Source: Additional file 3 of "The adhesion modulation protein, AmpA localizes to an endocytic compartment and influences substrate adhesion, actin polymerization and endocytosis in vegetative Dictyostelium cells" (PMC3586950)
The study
The authors compare growing Dictyostelium discoideum amoebae that are wild type, lack the ampA gene (knockout, KO) or overexpress AmpA, and ask what AmpA does in single-cell behaviour, using several surfaces and assays.

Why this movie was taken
It is the ampA knockout member of a set of three (wild type, knockout, overexpresser) filmed in the same assay. Cells grown in liquid medium were spotted on top of a very thin layer of 1% agar, 1 mm from a drop of 0.5 mM folic acid, a chemoattractant. Imaging began about 4 h later, from underneath, with a 40x objective on an inverted confocal microscope. Single grey-scale panel of unlabelled cells; no fluorescent marker. By the methods, one image every 10 s for 5 min; no clock is printed. Scale bar 20 µm. The direction of the folic acid source is not marked in the frames.

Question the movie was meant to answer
How do cells without AmpA behave on top of agar near a folic acid source, in shape, protrusions and displacement?

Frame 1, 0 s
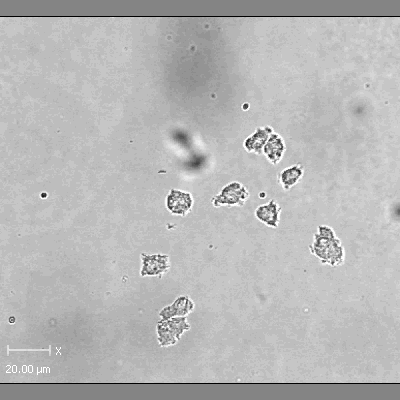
These are vegetative Dictyostelium amoebae, hunters of bacteria that read folic acid as a sign of prey. In wild-type cells, folate binds a G-protein-coupled receptor, and signalling through Ras and related pathways biases where Arp2/3-driven actin pushes out pseudopods, while myosin II retracts the rear. Net movement also requires adhesions that grip and then let go. AmpA is a secreted protein with disintegrin-like repeats, and earlier work found that cells lacking it stick more to each other and to their substrate. This movie asks whether knockout cells on soft agar can still turn protrusion into displacement near a folate source.

At the start, about ten amoebae, mostly 10–15 µm across, sit alone or in touching groups of two. Most lack one dominant front: short spikes and small knobs, probably filopodia and small actin-rich projections, stud much of their margins, and one cell is almost square with projecting corners. A few are asymmetric, including one drawn out into a narrow knobbly extension on one side, which could be a pseudopod or an unreleased tail. The paired cells fit the reported stickiness, but could also be chance contacts or recent divisions. One frame cannot show whether any cell is migrating, and the folate direction is unmarked.

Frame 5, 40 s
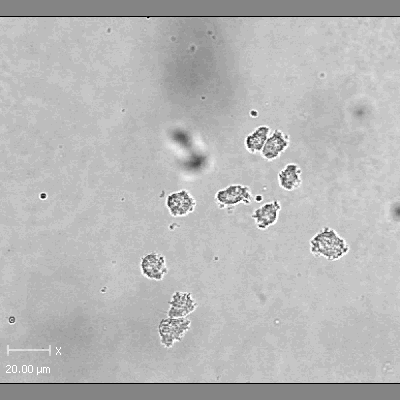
The knockout cells are remodelling their cortex actively but turning little of it into travel. Over 40 s spikes and knobs appear and vanish around most margins, while most centres shift about 1 µm or less and none more than about 2 µm, well under a cell diameter. Actin assembly and retraction are clearly working; what seems missing is one front that lasts. The square cell pulled in its corners and was nearly round by 20 s. The cell with the knobbly extension withdrew it by 40 s and grew small projections at the opposite end. It advanced only slightly, so that extension behaved more like a releasing tail, though an abandoned pseudopod would look similar.

Both clear pairs stay in contact even as one partner in each reshapes, which fits strong cell–cell adhesion without proving it. The largest object lost its separate lobe and now has one outline, through either lobe retraction or cell overlap. Excess grip or weak polarity could each explain the poor displacement, and no shared direction suggests a folate response yet.

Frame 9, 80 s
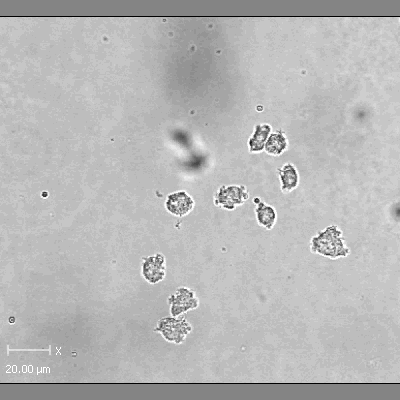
The knockout cells are still switching where they protrude faster than any protrusion can carry them, so activity cancels out: most centres end within about 1–2 µm of where they were. The lone cell below the upper pair changes from knobbed oval to triangle to cornered square, then to a smooth oval with one spike, all almost in place. Its corners probably mark points still gripping the agar while the cortex contracts between them. The elongated cell arches over two leg-like projections at 50 s, loses the arch by 60 s, and ends with knobs at both ends, so opposing fronts remain as plausible as excess grip.

In the lower pair, the broad contact shrinks to a narrow junction as the upper partner tapers toward it. They are partly peeling apart, yet remain joined, consistent with persistent adhesion. Another cell's new projection meets a small particle by 80 s; the particle also drifted closer, so this may be chance, and no engulfment is visible. No shared direction toward folate emerges.

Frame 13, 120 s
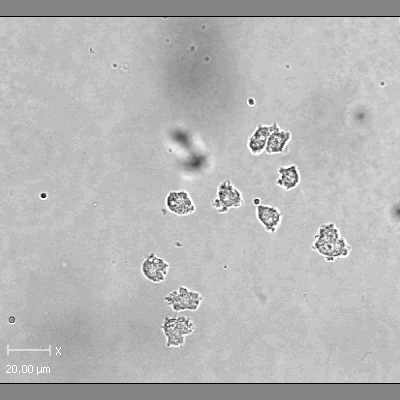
The knockout cells can give up a broad contact: the bodies of the lower pair part soon after 90 s as the upper partner withdraws its tapered end and spreads sideways into a many-pointed shape. A gap of about 2–3 µm is open at 120 s, though each body has shifted only 1–2 µm. From 110 s one thin thread spans that gap, so the partners are not fully free. It could be a membrane tether or retraction fibre still stuck to the neighbour, or the last bridge of a recent division; unlabelled cells cannot tell these apart. Retraction, probably driven by actomyosin contraction, thus undid most of the junction without either cell travelling away, but some attachment outlasts it. The upper pair stays joined.

The elongated cell gathers in its opposing ends by 90 s, throws out a pointed arm near its old axis by 110 s, then draws that back while building a projection roughly at right angles, again almost in place. That favours unstable polarity, although tight grip could still block travel. The cell touching the particle draws its knobbed projection back to a short point by 100 s; that point still lies beside the particle at 120 s, with no engulfment. The largest object becomes lobed again, so one or two cells both remain possible. No common heading toward folate appears.

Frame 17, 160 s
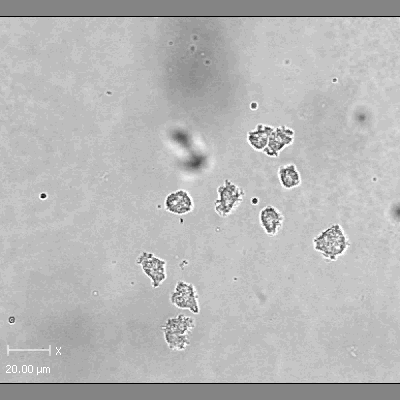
A few knockout cells can now set up a clear front and rear, but this polarity still buys them almost no travel. The nearly round cell above the lower pair pushes out a knobbed end by 140 s while its opposite end narrows to a tail, yet its centre moves only about 1 µm. The lower pair's upper partner likewise draws its many points into a compact body with one sharp tail, and moves about as little. The thread between it and its partner stays visible to 140 s, is faint at 150 s and is gone by 160 s, so the pair is now probably free after a slow, stretched release. The new tail forms beside the old attachment rather than from it.

The two polarized axes are roughly parallel, but most other cells do not share them, so a folate response remains unproven. Tails that taper without coming forward suggest that rear release is limiting here, probably because adhesion persists; 40 s may simply be too short to see it.

The upper pair remains joined as the right partner extends a foot-like projection beneath the left. The cell beside the particle retracts its pointed end and backs off by about 2 µm, ending that encounter without engulfment. The largest object smooths into one polygonal outline, favouring a single large cell.

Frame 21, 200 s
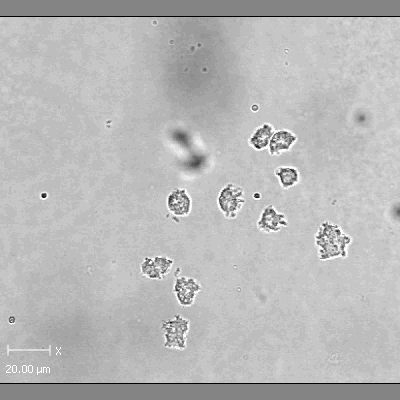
The knockout cells do release their tails, but the polarity behind each tail then collapses or yields only a short advance. The former lower pair's upper partner draws in its sharp tail by about 190–200 s while its leading end broadens, and it gains about 3 µm, near 5 µm/min and the quickest advance so far. It does this just after the thread to its partner was lost, which fits a cell freed from a tether but does not prove it. Its neighbour, polarized on a parallel axis at 160 s, pulls in its tail too, then spreads nearly at right angles and loses that axis. This weakens my suggestion that rear release was limiting: actomyosin can probably free these rears within about 30–40 s, and short-lived fronts now explain the poor travel better, though adhesion may still slow it.

The former pair's lower partner squares up, with points at its corners. The cell that left the particle smooths, then by 200 s pushes several finger-like projections from the flank away from the particle, hardly moving. The upper pair withdraws its foot and narrows its contact but stays touching. No shared heading toward folate appears.

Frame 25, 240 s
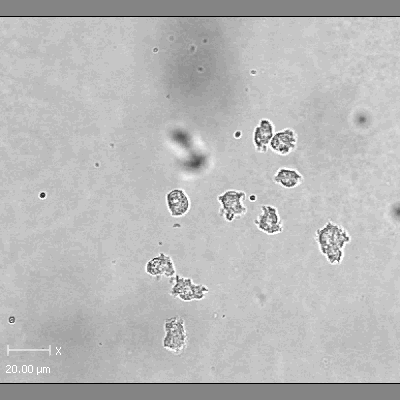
The knockout cells keep replacing one front with another, and most still end within about 1–2 µm of where they were. The cell that left the particle withdraws its fingers by 220 s, lengthens at right angles to them, then spikes at its base. The lone cell below the upper pair goes from rounded to triangular by 220 s, then to a lens with a point at each end, as if pulling on two opposed grips. By contrast, the roundish cell level with the elongated one becomes a smooth oval and still does not move, so competing projections cannot be the whole explanation; it may be resting or firmly attached.

The former lower pair's upper partner builds a knobbed front to one side while its other end stays drawn out, growing from about 13 to 19 µm long while its centre moves only about 1 µm. A loose scrap lies against that drawn-out end from 220 s, between it and its neighbour, so some of the spikes there may be contact with the scrap. The neighbour moves about 2 µm and now nearly touches it, perhaps by chance. The largest object gathers its broad base into a narrow lobe, reopening the one-or-two-cells question. The upper pair's contact shrinks to about a point. Headings remain mixed, with no shared folate response.

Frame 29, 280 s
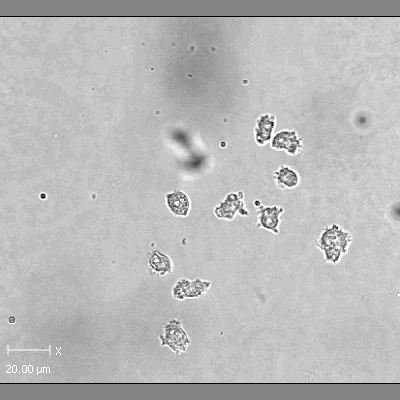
The knockout cells still replace old protrusions without keeping a single front, though one partner of the upper pair makes a real if short advance. That left partner draws up its knobbed base and shifts about 3 µm along its own axis, while the right one spikes on its far side. Their contact is now minimal or gone, although the bright edge halos could hide a thin link. The former lower pair's upper partner and its neighbour also avoid joining: the neighbour withdraws its near-touching end by 260 s, rounds up and backs off about 2 µm. Cell–cell stickiness is therefore not holding these cells in place. The scrap against the upper partner's edge can no longer be made out by 260 s; the cell may have taken it up, covered it or let it drift off, and no feeding cup settles which.

The elongated cell loses its basal projections, then pushes out a broad lobe and a narrow foot on opposite sides by 280 s, which probably cancel each other. The lone cell below the upper pair releases both points and rounds up with spikes on one side, almost in place. The cell that left the particle becomes many-cornered and meets it again with a thin projection, but the particle also moved toward it and no engulfment is visible. Headings remain unshared.

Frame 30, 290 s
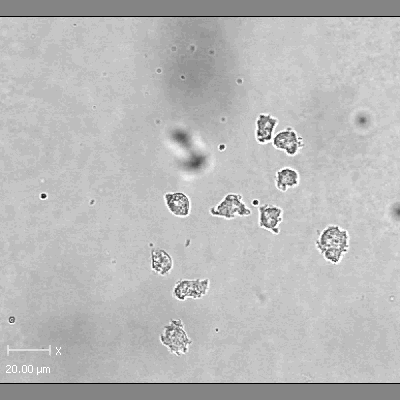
The knockout cells end as they began, with strong cortical activity and little travel. The elongated cell shows this best: within 10 s its broad lobe and narrow foot become two pointed feet, stretching it from about 17 to 20 µm while its centre barely moves. Opposed protrusions, probably anchored at their tips, are pulling against each other. The lone cell below the upper pair loses most of its side spikes, becomes squarer and puts out a basal foot, again in place.

The upper pair now shows a clearer gap, so these partners too have probably let go. The cell near the particle withdraws its thin projection while the particle shifts slightly away, with no engulfment. A rounded, separately outlined region at the base of the largest object could be a second cell, a lobe or a large vacuole.

Unstable polarity, perhaps with excess grip, fits best, but this movie alone cannot attribute it to AmpA loss or rule out slow folate-directed drift.

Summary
*Dictyostelium* amoebae travel when actin-driven fronts last, adhesions grip and let go, and actomyosin pulls in the rear. These ampA-null cells showed strong protrusion and retraction but poor coordination of the cycle. From 0 s, spikes and knobs turned over around most margins. By 80 s cells had reshaped almost in place. At 160 s two cells had a front and tail; both tails were in by about 190–200 s, one cell having gained about 3 µm and the other having lost its axis. At 280–290 s the elongated cell stretched between two opposed feet.

Small steps added up in some cells. From 0 to 290 s, most centres moved about 1–6 µm. The upper pair's partners moved roughly 7 µm each, and the lower pair's upper partner about 11 µm (a little over 2 µm/min), despite changing shape. The lower pair's bodies parted after 90 s but a thin thread joined them until about 140–150 s; the upper pair looks separated by 290 s. Contacts were therefore releasable, in one case slowly.

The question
Without AmpA, these cells were irregular and many-cornered, with short, transient, often opposed protrusions rather than one lasting pseudopod. Net displacement was under a cell length for all of them. The movie answers clearly for shape and protrusions (80, 160, 240 and 290 s) and for displacement over 5 min (0 versus 290 s). It answers only partly for behaviour near folate: five of ten drifted roughly the same way, but two went nearly the opposite way and three moved about 2 µm or less, and the source direction is unmarked.

The companion movies of the same assay agree with a travel defect: the median step between frames is about 0.4 µm here, against roughly 2 µm in wild type and 4 µm in the overexpresser. None prints a clock, so equal frame intervals are assumed and the ratios are rough. Unstable polarity, excess adhesion or both could cause the defect. Other work reports increased substrate adhesion in cells lacking AmpA [PMC9197732], but adhesion is not measured here. Macropinocytosis, prominent in cells grown in liquid medium, has also been identified as an inhibitor of folate chemotaxis [PMC4021067], and some of the ruffles could be feeding structures.

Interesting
1. The three farthest travellers all began in pairs, and the lower pair's centres went from about 11 to 24 µm apart. Its upper partner made its quickest advance just after the thread was lost. The square cell also neared that partner at 240 s, then withdrew. Contact could repel cells or supply polarity, the thread could be a tether that held them, or the pairs could be recent daughters still joined by a bridge. Confidence is high in a thread, low in its identity. Test: track many collisions and divisions, with membrane, tubulin and actin reporters.

2. Opposed points recur (the lone cell at 240 s, the elongated cell at 290 s), as if tips grip while the cortex pulls. Moderate confidence in the shapes, low in adhesion as the cause. Test: traction-force or interference-reflection imaging with labelled paxillin or talin.

3. One cell met a particle near 80 s and 280 s without visible engulfment, while a loose scrap against another cell was lost from view by 260 s. The particle may be inedible or drifting, uptake may be weak, and the scrap may have been eaten, covered or released. Confidence is low. Test: offer fluorescent bacteria and beads to all three strains and count uptake per contact.

